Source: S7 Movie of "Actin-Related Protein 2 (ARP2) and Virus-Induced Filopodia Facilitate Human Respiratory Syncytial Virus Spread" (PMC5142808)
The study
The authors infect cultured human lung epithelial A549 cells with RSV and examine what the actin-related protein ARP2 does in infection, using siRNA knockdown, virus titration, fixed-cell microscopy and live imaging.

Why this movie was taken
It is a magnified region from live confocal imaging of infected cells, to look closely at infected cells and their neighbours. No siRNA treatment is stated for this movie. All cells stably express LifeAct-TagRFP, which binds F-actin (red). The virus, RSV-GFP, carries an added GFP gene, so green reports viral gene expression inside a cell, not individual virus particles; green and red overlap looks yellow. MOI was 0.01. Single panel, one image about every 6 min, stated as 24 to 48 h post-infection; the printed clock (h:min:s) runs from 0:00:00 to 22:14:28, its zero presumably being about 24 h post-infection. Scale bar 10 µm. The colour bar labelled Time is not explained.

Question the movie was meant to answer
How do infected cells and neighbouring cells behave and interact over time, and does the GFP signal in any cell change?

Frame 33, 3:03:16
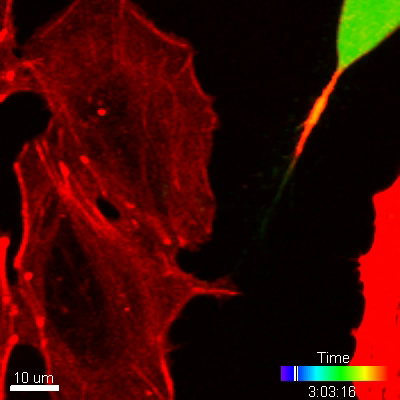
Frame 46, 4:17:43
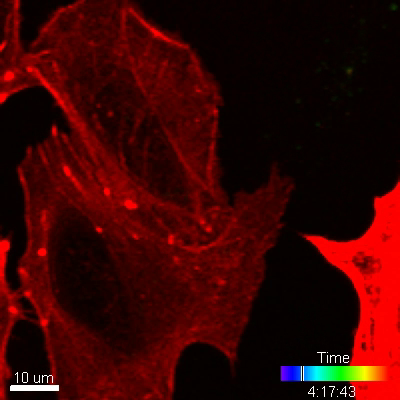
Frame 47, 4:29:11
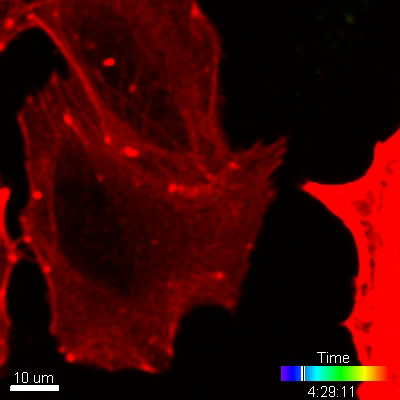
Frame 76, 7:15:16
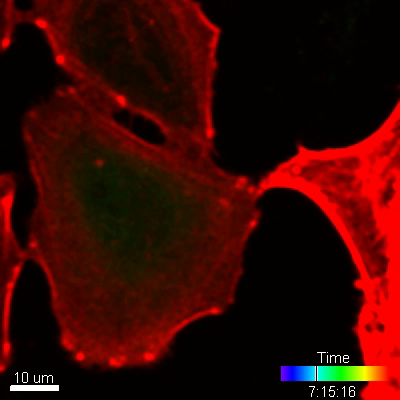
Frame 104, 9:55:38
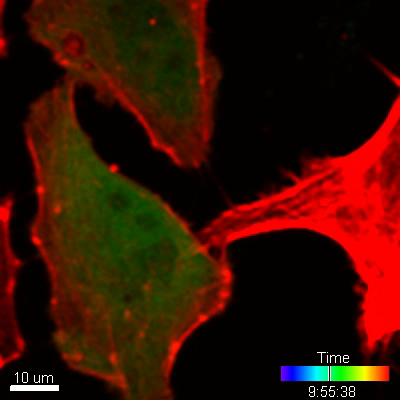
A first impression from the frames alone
GFP-bearing remnants may stay on the substrate for many hours until the saturated neighbour spreads over their site. Seen: the departing cell leaves GFP strands, beads and specks, and faint specks are still there at 4:29 and in later frames. From about 15:16 the advancing edge of the saturated neighbour carries GFP-bearing spots near that site, and they remain over it to about 17:45. Inference: these could be the old remnants, which would make a migration trail a delayed route for passing infected-cell material without direct contact. The weak GFP haze in this neighbour follows about 5 h later. Fresh debris from the upper cell could also explain the spots, and GFP does not show virus.

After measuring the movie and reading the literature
Infected cell's glowing litter stays, then is overrun
In one movie a crawling RSV-infected cell leaves GFP-containing specks that stay fixed to the dish for up to about nine and a half hours, until a neighbouring cell spreads over them and at least one speck appears to start moving; nothing shows that this litter infects the neighbour.

Not tested here, and not testable from this movie: whether the litter holds virus, is taken up, or infects. A tracking null under the red cell was also not run, and no calls remain.

As the first RSV-GFP cell crawls out of view it leaves green strands that break into beads and then specks. The jump at frame 46-47 is a clean 52-pixel stage shift; after correction five specks are found again to within about a pixel. Of five followed singly, four last until the neighbour covers them and one fades early. The three measured closely share one slow drift and otherwise stay within 0.6-0.8 pixel RMS for about 8 h; the best is on bare dish for about 9.6 h. Random substrate gives essentially nothing with the same detector. They are donor remnants fixed to the dish, not floating debris or noise.

The brightly red neighbour covers the first specks at about frame 115 and the last at 134. Three straight kymograph lines end there. One of four covered specks clearly moves, several pixels per frame while keeping its brightness. Two others may have stayed in place for a time, and one was lost in the red texture. So the neighbour probably moves at least one speck; whether it lies inside, above or below the cell cannot be told.

The bright spots on the neighbour's edge are not the visible specks: they enter from the top with the cell, first at frame 117 and again from about 145, and are several times brighter. A static remnant of that brightness had lain just beyond the later top border, so an older stretch of the trail is possible; fresh debris is as likely.

The neighbour's green haze is measurable from about frame 150 at matched red. Timing cannot separate trail infection from inoculum, earlier contact with another infected cell, free virus or scattered light; another dim red region rises too.

Of five other movies opened, only S5 shows a clear long-lived patch, about 11 h; the crossing-cell test there failed its bare control. S6, S12, HMPV and mock gave little or nothing to test.

In the passages read, the source paper presents S7 as filopodia-driven spread and does not describe durable trails. Fig 8 shows F-positive filaments between fixed cells, called shed virions; Fig 9 is scratch migration; the rest were not opened. Migrasomes that stay behind or are engulfed are established, and virus-bearing ones are reported for four other viruses. This is a timed RSV example of a known behaviour, from one donor. Deciding test: stain trails for F, N and genomic RNA, and place naive cells on donor-free trails.

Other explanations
1) Bright edge spots are the visible in-field specks: about 10%; they enter from the top edge and are brighter. 2) Bright edge spots are off-field remnants of the same trail: about 45%; a pre-cut static remnant of matching brightness lay there but cannot be followed. 3) They are fresh debris from other infected cells: about 45%. 4) Neighbour's own vesicles: cannot explain specks there before it arrived; could explain some moving spots after cover, including later S1 positions. 5) Specks stay put under the cell and red-edge fringe or texture mimics movement: possible for S2-S4, less so for S1 (DoG 5.8-8.1 at frames 133-137); an under-cell null was not run. 6) Haze is infection by inoculum, direct contact with the lower infected cell (from about frames 73-115), free virions, or scattered light: favoured but not separable from the trail. Timing does not decide: haze is measurable about 2 h after S1-S3 are covered, but 4-5 h after the first in-field specks are, off-field contact may be earlier, and the source paper scores GFP as early as 6 h after infection.

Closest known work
Nearest opened: PMC11473597 (passages): migrasomes are left behind, may stay in place, or are engulfed by neighbours; also retractosomes. Same: the persistence-then-contact sequence. Differs: no RSV in the passages read. PMC12510583 (opened): virus-induced migrasomes for SARS-CoV-2, CHIKV, VACV and HSV-2, with virions and proposed transmission; purified HSV-2 migrasomes infect cells. Differs: no RSV among its four viruses and no residue followed until a neighbour overran it. PMC10436035 (HSV-2): tried, not available, known only via these reviews. PMC5142808: source. What is left as new: a timed RSV example, without virus or infectivity. Searches in checks returned no RSV migrasome paper, within an open-access title and abstract search.

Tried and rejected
Haze as proof of trail infection: not accepted; other routes fit and another red region rises. My first draft called the haze too early for trail infection; that was too strong, since first cover was 4-5 h before it. Edge spots as the visible specks: rejected by kymograph. Mobilisation of all of S1-S3: narrowed to S1, as S2 and S4 may have stayed and S3 was lost. S5 clearance by a crossing cell: rejected, bare controls faded too. Speck counts across movies are rough, as filopodia and compression blocks score. The first null run crashed and was rerun. Missing: an under-cell tracking null and the unopened figures; no calls remain.

